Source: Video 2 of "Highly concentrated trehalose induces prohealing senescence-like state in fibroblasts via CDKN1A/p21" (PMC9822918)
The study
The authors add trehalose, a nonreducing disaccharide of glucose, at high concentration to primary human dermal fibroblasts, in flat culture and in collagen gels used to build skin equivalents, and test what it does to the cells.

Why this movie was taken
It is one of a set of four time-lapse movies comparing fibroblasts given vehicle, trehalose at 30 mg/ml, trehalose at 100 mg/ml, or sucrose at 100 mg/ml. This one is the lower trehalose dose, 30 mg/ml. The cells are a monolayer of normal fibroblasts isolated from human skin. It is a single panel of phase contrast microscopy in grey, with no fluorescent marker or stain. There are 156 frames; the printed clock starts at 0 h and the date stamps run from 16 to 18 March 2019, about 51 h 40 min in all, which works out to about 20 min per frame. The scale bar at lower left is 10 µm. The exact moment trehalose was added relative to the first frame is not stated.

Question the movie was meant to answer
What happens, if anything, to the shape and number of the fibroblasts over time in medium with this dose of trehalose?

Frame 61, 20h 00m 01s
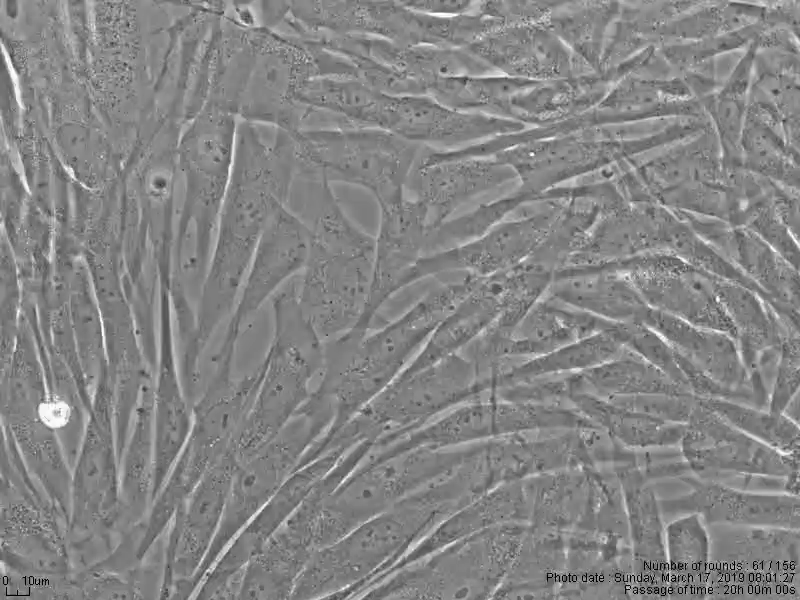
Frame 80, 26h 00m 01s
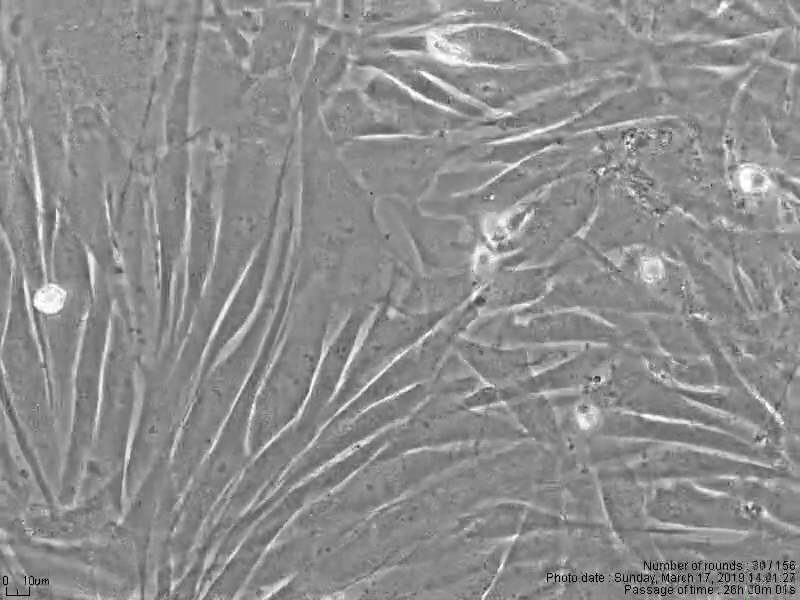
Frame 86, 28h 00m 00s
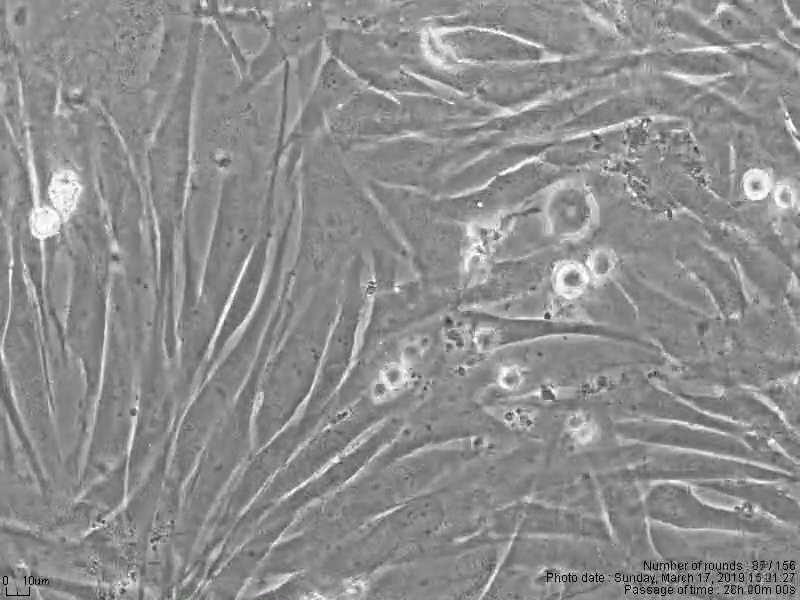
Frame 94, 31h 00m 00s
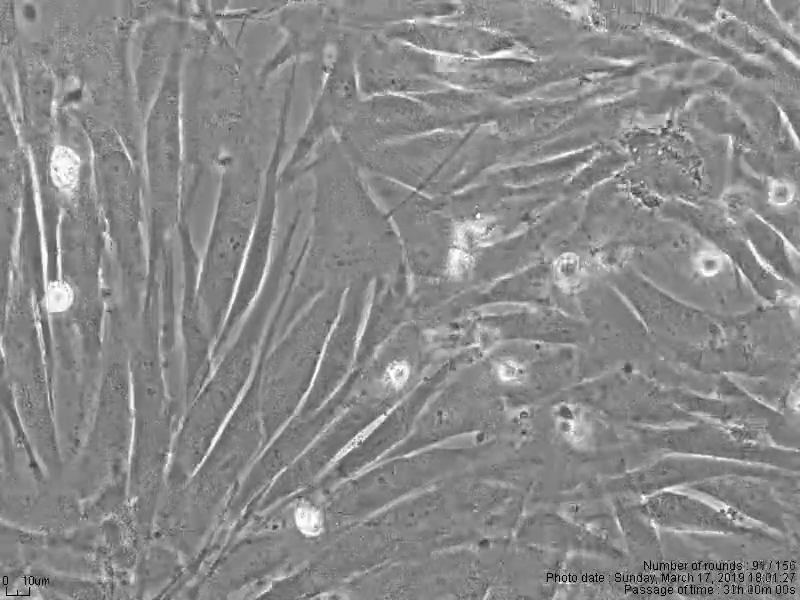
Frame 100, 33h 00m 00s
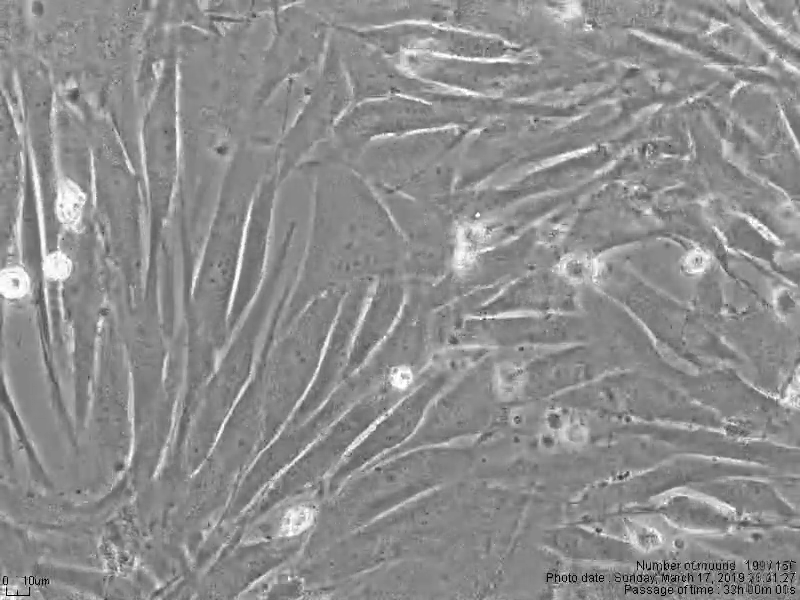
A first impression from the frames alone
Alignment stalls as separate domains instead of merging into one nematic sheet. Seen: by about frame 61 the cells are ordered locally. The vertical, diagonal and transverse domains are still distinct at frame 156, and the flat junctions between them never resolve. The earlier summary gives local order of about 0.70 to 0.71 here, against 0.74 to 0.97 for vehicle. Known: crowded fibroblasts normally coarsen their alignment through contact guidance. Inference: this dose may block coarsening while leaving individual spindle shape intact, through lower motility, fewer cells, persistent gaps or dead cells acting as obstacles. A defect that happens to sit in this field could give the same result.

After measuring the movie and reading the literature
Skin cells keep several alignment patches under trehalose
In one small field of human skin cells given a moderate dose of trehalose, patches of cells pointing in different directions persisted for two days while the one untreated field lined up; such patches are normal in these cells, so one field per dose cannot show whether trehalose blocks alignment.

The tests that would decide cause, several fields per dose and vehicle fields matched for starting order and density, cannot be run: there is 1 field at 30 mg/ml and 1 vehicle field. So the pattern is reported and the cause is left open.

Confluent skin fibroblasts line up with neighbours and form domains. In the treated field global order fell from 0.27-0.35 to 0.05 by frame 61 and ended at 0.15; vehicle rose from 0.49 to 0.90. Treated local order and correlation length stayed flat. Filter scale, masking of bright bodies and coherency weighting do not change this. Left cells stayed vertical, lower-centre cells diagonal, upper-right cells transverse. There are no repeated frames or stage jumps.

Two parts of the claim are overstated. The turn between domains is largely a smooth fan. The sharp upper-centre junction persists to about frame 136, then starts to close: spindle cells bridge it, local order rises to about 0.78 and its coarse defects disappear.

The field is about 350 x 240 um, two to three cell lengths. The treated field began with conflicting domains, vehicle with a majority direction. Both vehicle panels in Fig. 5a, at 24 h, show curved or differently oriented domains (by eye). The nearest paper, PMC7719137, finds patches several cell lengths long in human-skin fibroblasts. Persistent domains are therefore ordinary.

Several measurements speak against mere sampling. Vehicle cleared its own flat junction by frame 100. At the end even 60 px boxes differ (0.84 against 0.99), and the best 300 px treated box (0.83) is below the worst vehicle box (0.89), though they overlapped at the start. Texture motion in frames 2-60 was about half as fast, 4-6 against 8-12 um/h, with poor matching and unknown treatment time.

Jamming is not supported: after frame 81 speeds overlap and the treated pattern still fluctuates. Lower cell number is not established; viability at this dose equals vehicle at 24 h. Bright rounded bodies are commoner in 4 of 5 late frames sampled, but mostly appear after the domains formed. The 100 mg/ml trehalose and sucrose fields lose confluence and are not usable dose steps. The paper describes shape and growth, not alignment, in the passages read.

I commit to ordinary domain structure plus field sampling at about 65%, trehalose slowing of coarsening at about 25%, the rest open. What is seen is a difference between two fields; every cause is untested.

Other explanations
1. Trehalose 30 mg/ml slows coarsening (about 25%, no mechanism tested). For: the three 'against' points above; early texture motion 5.1, 6.4, 4.3 um/h (frames 2-60) against vehicle 11.5, 10.5, 7.8, and motion less along the director (0.66-0.81 against 0.72-0.94). Against: one field each; time of addition unknown, so the difference may precede treatment; early match quality is poor (63-81% usable blocks) with heavy compression; shape and flat patches change apparent speed.
2. Jamming as the reason for the stall after frame 61: not supported. Vehicle was still faster at 61-80 (3.2 against 1.7 px per 20 min), but after 81 the ranges overlap (tre30 1.7-2.2, vehicle 1.6-2.7), and the tre30 pattern is less persistent, not frozen (15-frame persistence 0.90-0.95 against 0.95-0.99).
3. Fewer cells: not established; cells were not counted. Ridge spacing in ordered boxes is coarse (25-33 px tre30, 25 px vehicle late). CCK8 shows 30 mg/ml equal to vehicle at 24 h (Supp. Fig. 8), though the text says trehalose inhibited population growth.
4. Dead or rounded cells as obstacles: more bright round bodies in 4 of 5 sampled frames 80-154 (tre30 7, 11, 13, 6, 11; vehicle 1, 3, 5, 8, 5), reversed at 140. Masking does not restore order and only 1 was present at frame 61. Not the initiator; may help persistence.
5. Debris and texture noise: may lower tre30 local order, but cannot make the domain angles.

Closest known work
PMC7719137 (opened), the nearest: human-skin fibroblasts form swirling patches of limited coherence length at confluence; collagen coating makes cells rounder and shortens coherence length without significantly changing motility or number. Same: skin fibroblasts, multi-domain sheets, structure tensor and C=0.5 length. Differs: coating not sugar; ten fields of about 7 x 5 mm per dish. Left as new: only the possible trehalose effect, untested here.
PMC10878985 (opened): normal dermal fibroblasts align less over long range than keloid ones; IL-6 raises alignment. Differs: disease and cytokine, no trehalose.
PMC10019763 (opened): in C2C12 sheets defects annihilate, then plateau at 1-4 per mm2; stationary ones persist though cells move. Differs: cell type; obstacles only hypothesised.
PMC10372565 (opened): fibroblast speed decays at density and alignment worsens with packing, on patterned ridges. Differs: imposed defects.
The source, PMC9822918, was the only trehalose-fibroblast morphology paper returned.

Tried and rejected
Fine-scale defect counts (8-19 of each sign in tre30) were rejected as texture noise and replaced by sigma-30 winding, itself noisy from frame to frame. A first bright-body mask captured almost nothing in tre30 and vehicle and was replaced in a check. The first drift and motion script returned nothing and was redone as checks. A single stable -1/2 defect as the cause was rejected: a negative winding recurs near (370-456, 176-240), but from frame 80 usually with a + partner, and it is gone by 145-154. Jamming after frame 61 was not supported. Ridge spacing was too coarse for density.

